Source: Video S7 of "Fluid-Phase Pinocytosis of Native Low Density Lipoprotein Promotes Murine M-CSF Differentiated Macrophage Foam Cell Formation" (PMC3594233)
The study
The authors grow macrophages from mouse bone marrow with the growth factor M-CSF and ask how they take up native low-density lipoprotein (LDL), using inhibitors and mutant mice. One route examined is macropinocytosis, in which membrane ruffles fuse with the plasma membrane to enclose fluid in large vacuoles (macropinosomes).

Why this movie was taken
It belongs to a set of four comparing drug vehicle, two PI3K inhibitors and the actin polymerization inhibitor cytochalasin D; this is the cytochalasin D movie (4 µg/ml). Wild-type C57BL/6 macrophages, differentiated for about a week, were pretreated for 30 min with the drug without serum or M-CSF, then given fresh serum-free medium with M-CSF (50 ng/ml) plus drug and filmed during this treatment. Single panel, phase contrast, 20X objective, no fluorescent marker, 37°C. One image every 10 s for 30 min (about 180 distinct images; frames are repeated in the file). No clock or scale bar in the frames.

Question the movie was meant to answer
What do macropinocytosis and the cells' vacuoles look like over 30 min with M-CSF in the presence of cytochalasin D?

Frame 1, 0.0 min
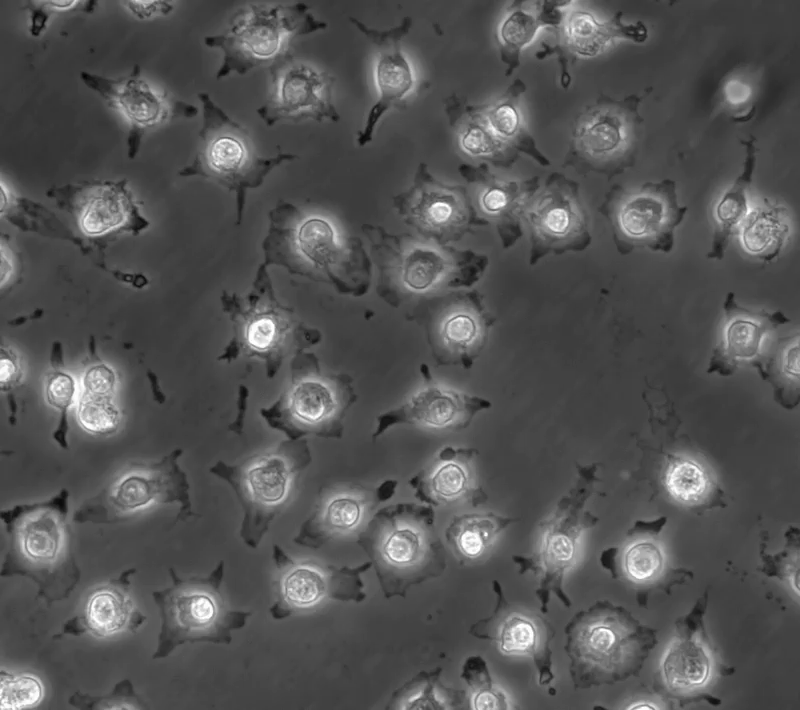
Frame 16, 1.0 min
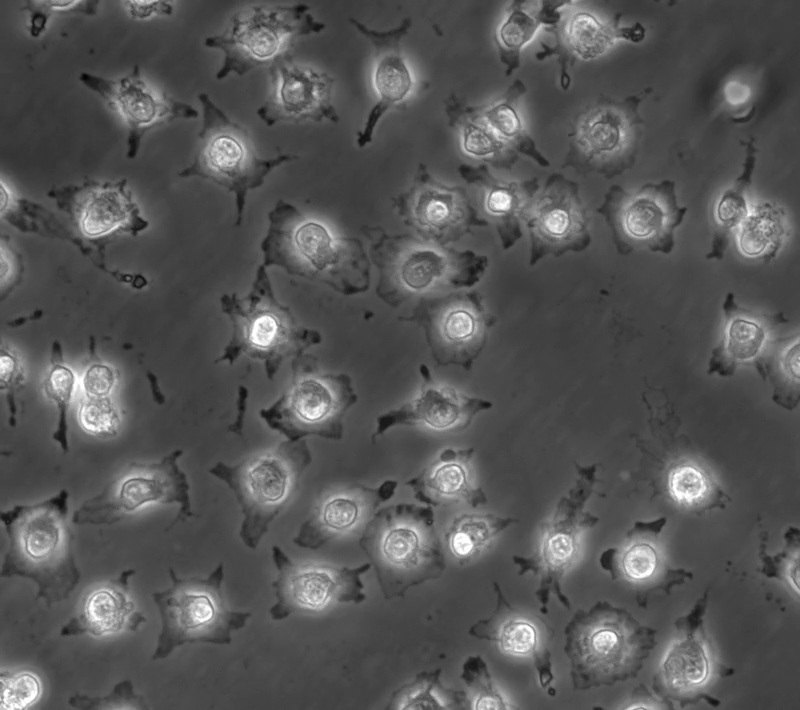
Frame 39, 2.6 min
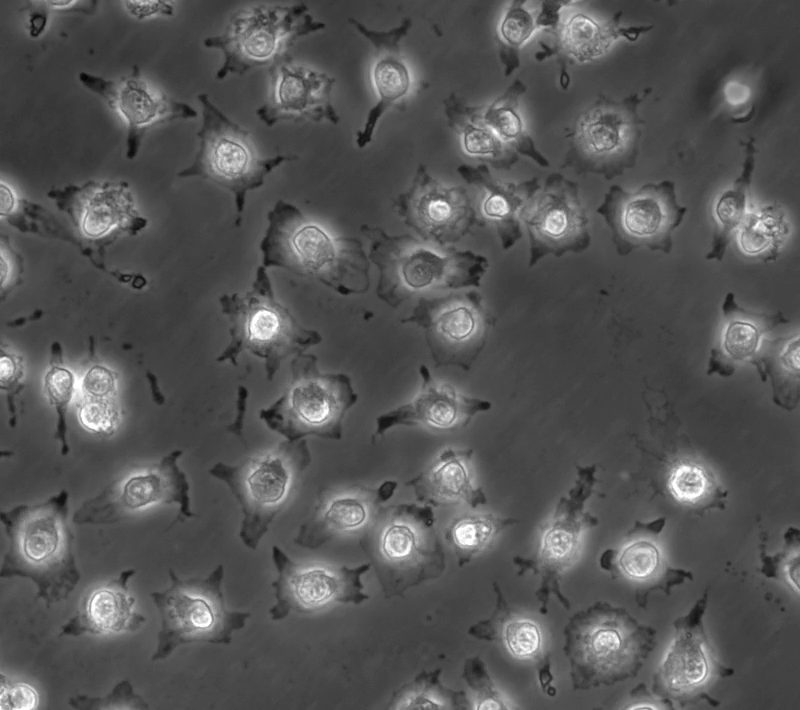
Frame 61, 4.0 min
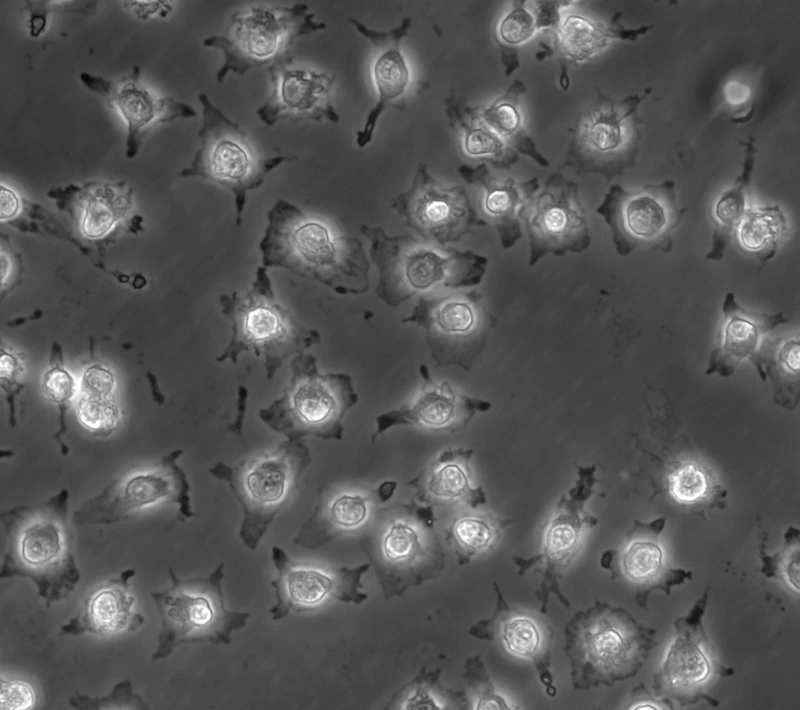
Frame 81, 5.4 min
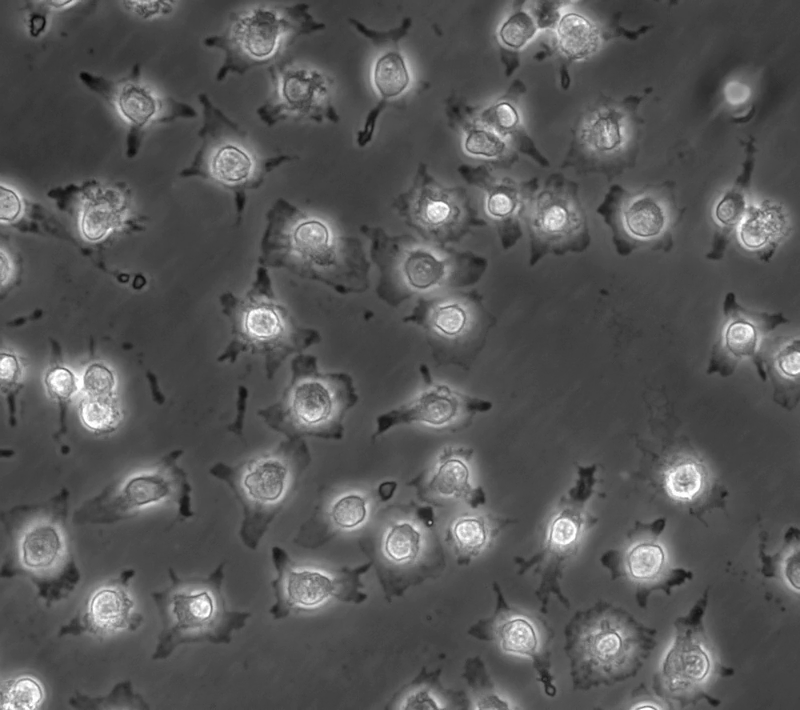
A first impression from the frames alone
One cell swaps its spread side back and forth despite cytochalasin D. Seen: at the start the lower side is a square, pale sheet while the upper margin is dark, striped and then collapsed into a knob. From about 9.4 to 11 min the upper knob dissolves and the upper margin fills out, while the lower edge becomes a dark, folded tip. At about 21–23 min the lower tip unfolds, and by about 24.6 min a broad lower sheet is back. The notes treat these as separate folding events, but together they look like a seesaw in which one side spreads as the opposite side folds. Established: opposite edges can compete for membrane, tension or signalling in moving cells. Inference: a limited membrane reserve and pressure-driven flow could make the sides trade area without normal barbed-end growth.

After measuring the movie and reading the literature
Drugged cell's edges clump and re-flatten, no seesaw
In one drug-treated macrophage the flat edges gather into dark clumps and later flatten again, as happens at several other places in the same movie, but the two sides do not take turns like a seesaw: the outermost edge hardly moves while the bright cell body leans to one side and back.

The seesaw does not hold up, and three limits come first. The near-constant outline was measured in one cell only. A comparison with undrugged cells could not be made. No molecule was imaged, so the cause is unknown.

What is seen is real edge movement under cytochalasin D. At the start the focal cell has a dark, striped upper margin that gathers into an upper-right knob; the knob dissolves at about 9.5-11 min. The lower tip slowly darkens into a dense plug by 12-21 min, then opens within about two minutes into a pale sheet.

The two sides do not take turns. The lower tip darkens from 3-5 min while the upper knob is still dense. At 24-27 min both sides are open and a third place, the right corner, is darkening. Kymographs and a tracker checked on synthetic retractions keep the outermost edge nearly in place, with total footprint varying by 1.4%. The bright body leans 11-13 px towards the lower side and returns, exposing upper sheet and covering lower sheet; this makes the visible areas look exchanged (r -0.74). Inside that edge the lower sheet really is gathered: its dark area halves and returns while summed darkness changes little, and its left flank pulls in. So the outline is not perfectly fixed.

The gathering is not unique to this cell. By eye, 5 of 7 other sites go pale, dark, pale. Of 5 measured, 4 shrink to about half their area and come back; one is weak. At these sites the edge does shrink, so the fixed edge is not general. An earlier count of 17 of 22 cells is withdrawn because a control window also passed.

Some results favour alternation. Upper and lower footprints correlate at -0.65 in the focal cell, on very small changes. The most variable sector and its opposite average -0.20, but a non-opposite sector gives -0.19. In 7 of 22 other cells opposite sectors average below -0.3; the overall mean is -0.08 +/- 0.06. Alternation in some cells remains possible. The body leans clearly with the most variable edge in 4 of 22 cells and clearly away in 2.

The likeliest cause, by inference, is leftover contraction gathering the sheet and then relaxing. The nearest paper opened reports cytochalasin B collapsing fibroblast actin into adhesion-bearing patches. The source paper's stills and text do not describe the cycle.

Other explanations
(1) Seesaw from limited membrane or pressure, about 10%. For: the negative correlations listed above. Against: overlapping folds, both sides open at 24-27 min, a third corner folding, and opposite-sector mean r -0.08 +/- 0.06 over 22 cells without the focal one; the earlier 24-cell value was -0.04 +/- 0.06, which included the focal cell and an out-of-focus object. Neither run establishes anticorrelation, though -0.077 lies below the earlier shift null (-0.04 to 0.07), which was built for that earlier set. Membrane tension and pressure: not imaged.
(2) Body lean drives the edge clumping, about 15%. For: focal coupling; r above 0.5 in 4 of 22 other cells. Against: r below -0.5 in 2 of 22, mean 0.09 +/- 0.08.
(3) Focus or halo artefact as the whole explanation, about 5%. Against: nearby edges change at different times and the opening tip shows spikes and moving texture. Halo does bias every area next to the dome.

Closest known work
Nearest opened: PMC4847871 (matched passages). Cytochalasin B for 30 min breaks fibroblast cortical actin, lamellipodia and stress fibres into actin patches, most adhesion-protein positive, and it cites a myosin II core. Same: a cytochalasin, edge actin collapsing to patches. Differs: fibroblasts and muscle cells, related drug, stained patches, no reversible edge cycle in the passages read. Left as new: repeated gathering and re-flattening of the same edge in living macrophages in cytochalasin D, as a description only.
PMC3972233 (opened): glioma nuclei on patterned lines oscillate, some in 100 nM cytochalasin D; different cell and geometry.
PMC4900667 (opened): membrane tension inhibits distant protrusion in neutrophils; it makes a seesaw plausible but concerns actin-driven protrusion.
PMC6750930 (abstract only): macrophage particles left on lamellipodium retraction.
Ten searches found no macrophage paper on this cycle; older literature outside the open collection was not covered.

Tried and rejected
Seesaw across the field: not established. Fixed outline as a general property: dropped, because other clumps visibly shrink from their former outlines. Count of 17 of 22 cells passing a darkness-cycle threshold of 8: dropped, because 1 of 4 intended blank windows also passed (11.1; the others 5.6-6.4) and those windows were not truly empty. Site s6 is weak: area 1895, 1564, 2114, with its contour near background. Area windows also contain some background and neighbouring material. Outline trackers in checks failed their checks. Cross-movie darkness counts were rejected. Loading error redone.

